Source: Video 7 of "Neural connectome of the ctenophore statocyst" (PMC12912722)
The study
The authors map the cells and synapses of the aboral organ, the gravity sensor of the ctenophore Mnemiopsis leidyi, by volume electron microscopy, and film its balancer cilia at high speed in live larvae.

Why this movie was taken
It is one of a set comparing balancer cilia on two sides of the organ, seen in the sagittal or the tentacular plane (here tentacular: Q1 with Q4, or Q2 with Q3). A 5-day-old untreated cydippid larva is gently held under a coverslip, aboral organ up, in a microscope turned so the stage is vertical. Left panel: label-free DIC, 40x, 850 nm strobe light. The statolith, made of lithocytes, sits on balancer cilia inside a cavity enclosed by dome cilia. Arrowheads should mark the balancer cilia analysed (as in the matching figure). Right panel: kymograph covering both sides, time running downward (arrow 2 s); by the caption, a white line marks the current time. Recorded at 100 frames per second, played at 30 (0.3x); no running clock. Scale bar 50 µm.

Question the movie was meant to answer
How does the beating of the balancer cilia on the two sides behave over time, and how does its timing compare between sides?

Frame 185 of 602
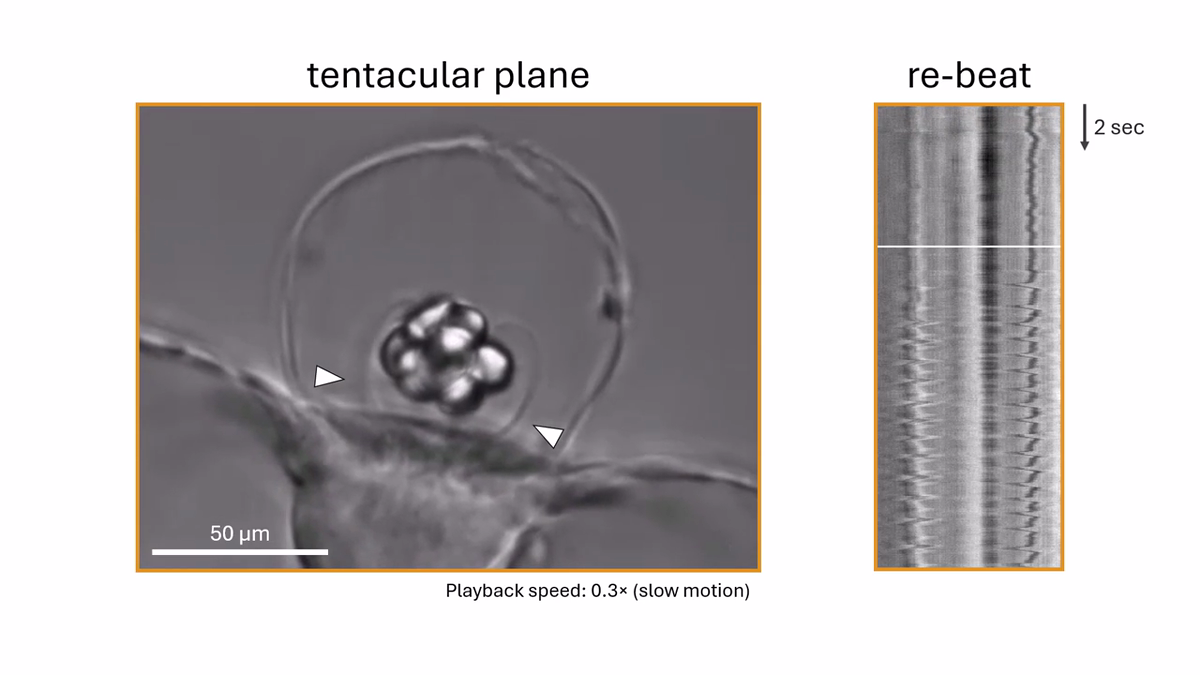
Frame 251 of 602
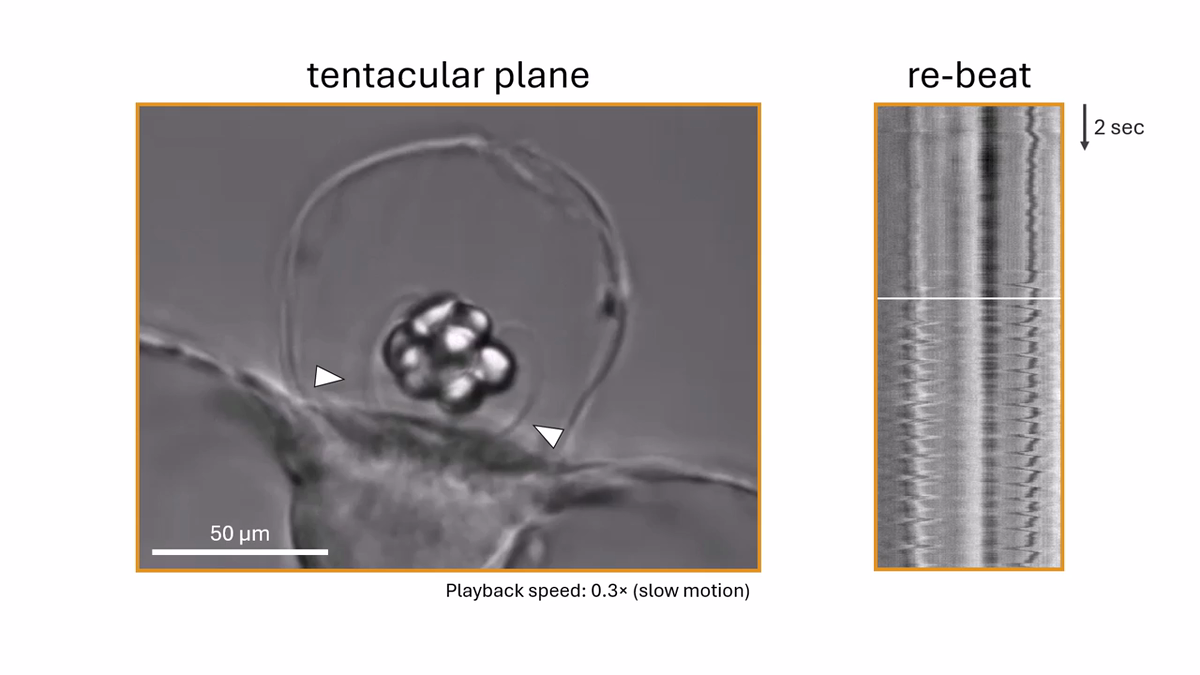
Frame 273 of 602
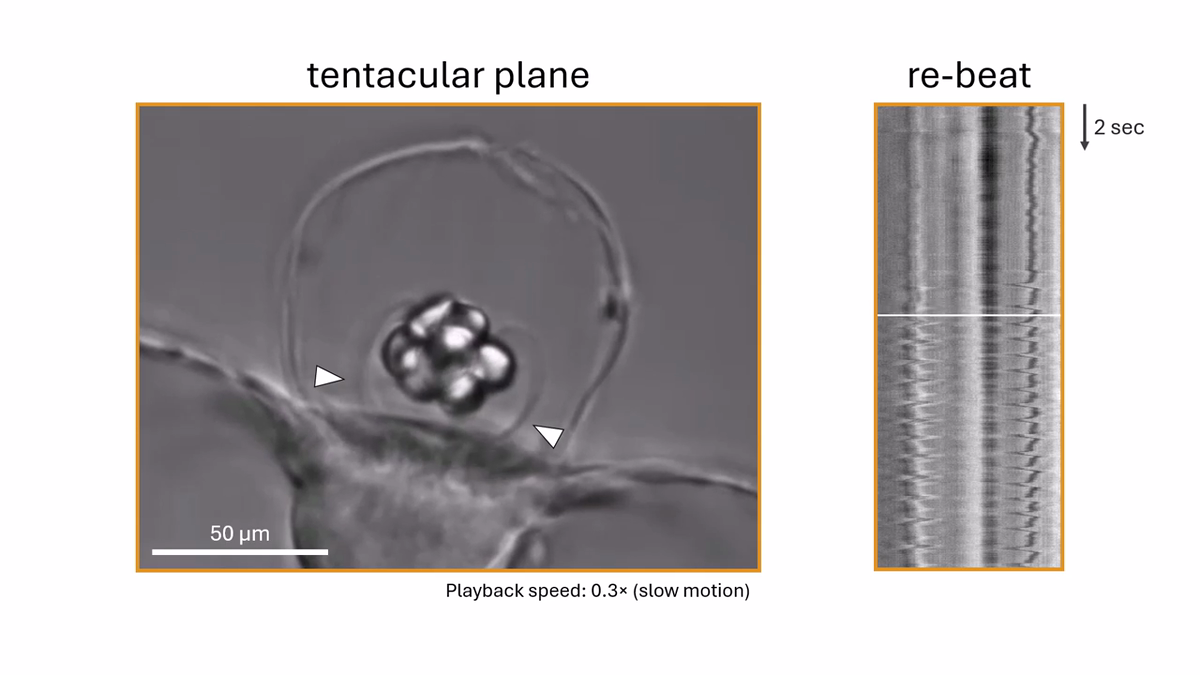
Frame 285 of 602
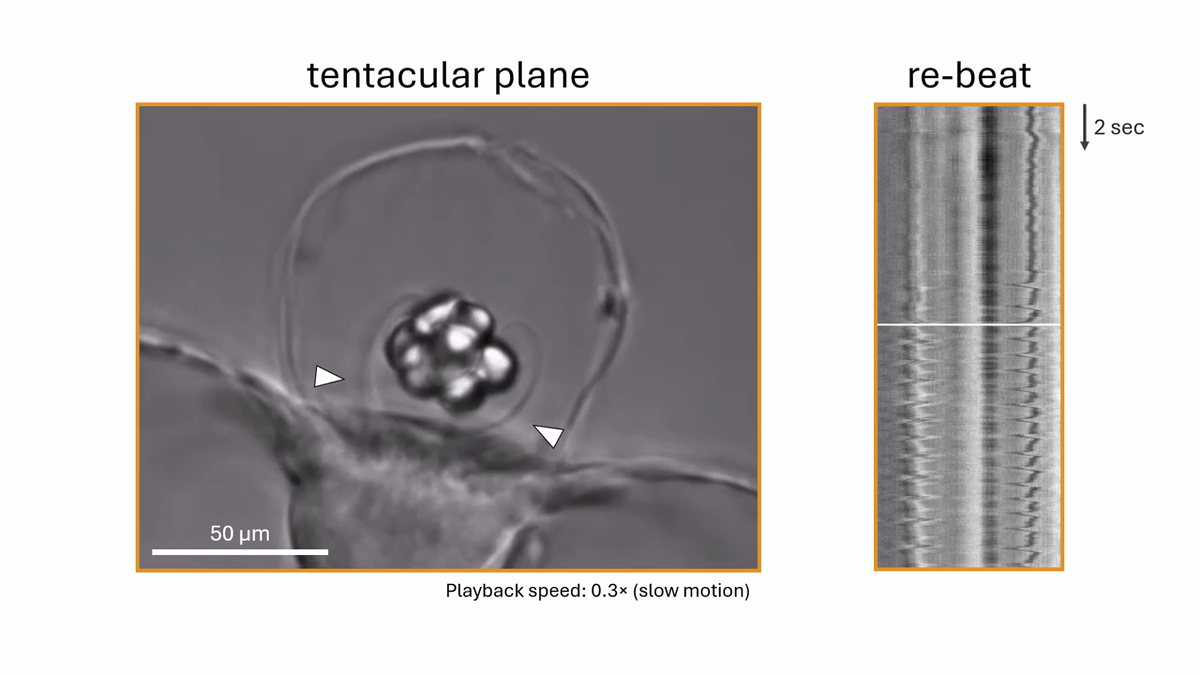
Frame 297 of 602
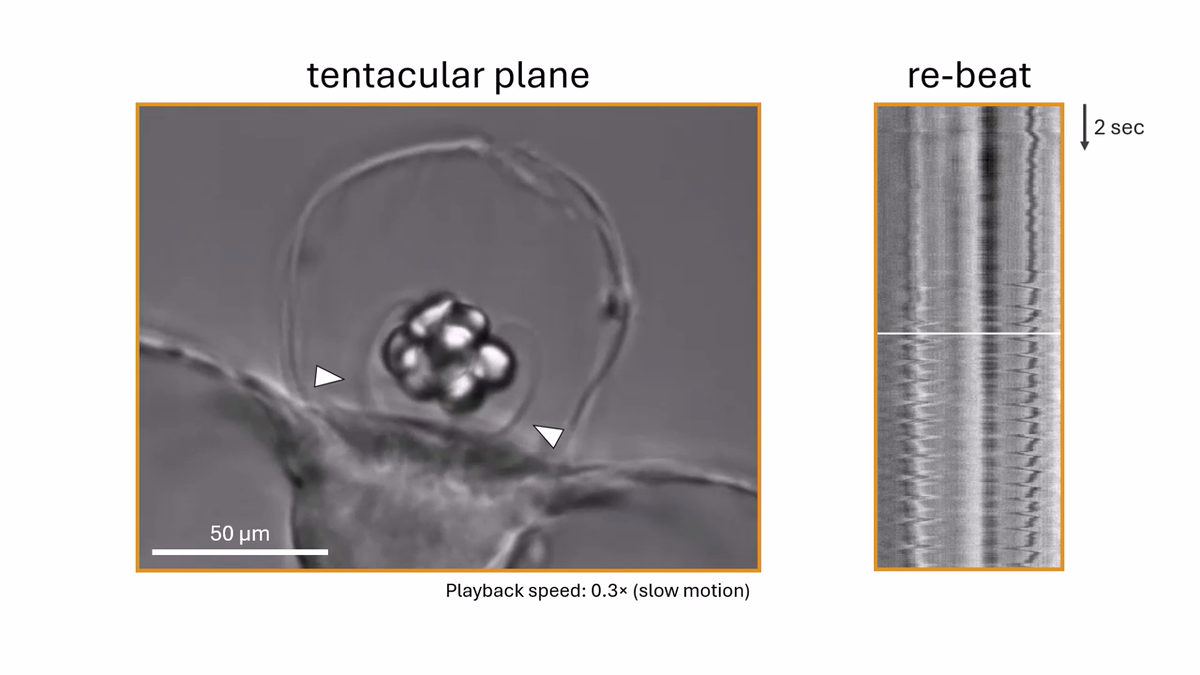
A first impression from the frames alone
Staggered release: one side restarts fully about two cycles early while the other gives only a weak deflection. Seen: the lower-arrowhead group makes a large stroke at about frame 234. The opposite group shows only a slight deflection about three frames later and does not stroke strongly until about frame 282. Inference: one release signal could reach both sides, with different thresholds or recovery times. The weak response could instead be passive coupling through fluid or statolith, in which case the sides restart separately. The statolith moves little at the first strokes, so mechanical transfer through it has limited support.

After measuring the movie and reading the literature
One balancer side restarts half a second later
In one filmed restart, one side of a comb-jelly larva's gravity organ resumed full ciliary strokes about 0.5 s before the opposite side, which first showed only a small movement that could be a weak restart or just a passive nudge.

What cannot be settled comes first: the movie contains one restart in one larva, with no calcium or voltage signal, so the cause of the stagger is untested.

The stagger itself is clear. After about 2.3 s of arrest, the right (lower-arrowhead) balancer strokes at frames 234, 261 and 285; the left makes its first full stroke at 282, 0.48 s or about two leader cycles late. Raw DIC frames agree. Afterwards the right repeats about every 21 frames and the left about every 26, so the sides do not stay in step.

The left side's earlier weak movement is present but close to the noise by one measure. Kymograph contrast reaches 20.3 at frame 238 and 16.3 at 265, against an arrest maximum of 12.0, or 0.60 and 0.44 of a full left stroke. As displacement these are only 2.3 and 1.1 px, against an arrest null whose 95th percentile is 2.3. The first is a lean held until about frame 255. The statolith moves about 2 px towards the leading side then, but drifts as much during the arrest.

Its meaning stays open. A held lean with a statolith shift suggests a passive tug. The late side in sagittal Video 5 also leaned inward, though drift was not validly removed there. Against a tug, arrested sides in Videos 6 and 8 did not follow the beating side (0 of 2), the lean tracks the statolith poorly (r=0.19), and later small left movements are unrelated to right strokes (n=13). That last result also means the finding's own refutation test is not met. Nor is a shared trigger shown: two events carry it, and a third left movement at frame 252 fits no right stroke. I put local restart plus passive lean at about 45%, shared signal with weak first response at 30%, and chance partial strokes at 20%.

The source paper already plots re-beat lag (Fig. 4D) and calls it near-simultaneous, within one beat phase. Its Fig. 4C example shows the late side firing and then skipping beats. The kind of event is thus known. What remains is that this illustrative movie's full-stroke lag exceeds all five tentacular points (about 0.05-0.32 s). If the larva is among them, the weak movement may have been scored as onset; the source data were not available to check. In Platynereis, opened for comparison, ciliary bands resume 19 ms apart. The modest value is a caution about onset scoring. Scoring weak and full onsets separately across the authors' 2-min recordings would test it.

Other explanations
1) One release signal reaching both sides, with a weak first response on the left, about 30%. For: weak movements follow the first two right strokes by 4 frames, 2 of 2, after a quiet arrest; arrested sides in Videos 6 and 8 show no passive following; Fig. 4C's tentacular re-beat shows the late side firing once at about 0.17 s, then not again for about 0.96 s (my reading of one published example). Against: n=2, only one of the two exceeds 2 px, the frame-252 movement is unrelated, and the first is a held lean rather than a stroke.
2) Spontaneous partial left strokes or out-of-focus neighbouring cilia coinciding by chance, about 20%. For: 13 small left peaks in frames 228-594 are random in right phase. Against: nothing as large during frames 60-205 (maximum 12.0).
3) Full left stroke at 234 hidden by focus: under 5%. The left cilium stays visible in DIC at 229-259, and the same line shows full strokes from 282.
4) Body motion: under 5%. Shift under 1 px at 231-245.

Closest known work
Nearest: PMC12912722 (opened), the source: lags between sides are plotted and called near-synchronous. Left as new: a full-stroke lag of about two beats in this one tentacular restart, and a small movement of the late side before it. PMC5531833 (opened, passages): Platynereis cilia resume after coordinated arrest with 19 +/- 3 ms delay between bands; same kind (ordered restart), much shorter, different animal. PMC10272528 (opened, keyword passages): ctenophore cilia recordings; keywords matched only its references, nothing on balancer restart. PMC7017327 (abstract only): review of neuronal control of cilia. Tamm's and Lowe's balancer papers were not found in the open collection, so prior description there is unchecked.

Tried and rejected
Passive coupling at every right stroke: five isolated later right strokes gave left contrast 18.8, 23.8, 19.7, 15.0 and 7.5, apparently like the early weak ones, but windows without a right stroke give as much (median 16.7, 54 overlapping windows) as those with one (15.0, 25 windows), and phase is random; rejected as evidence. Statolith position as predictor: weak (r=0.19). Video 6 DIC average: alignment failed. Video 5 body correction: trace flat at zero, so not a valid correction. Hidden full stroke, body motion and frozen frames: rejected. Video 7 as the Fig. 4C recording: rejected (0.17 s lag there).

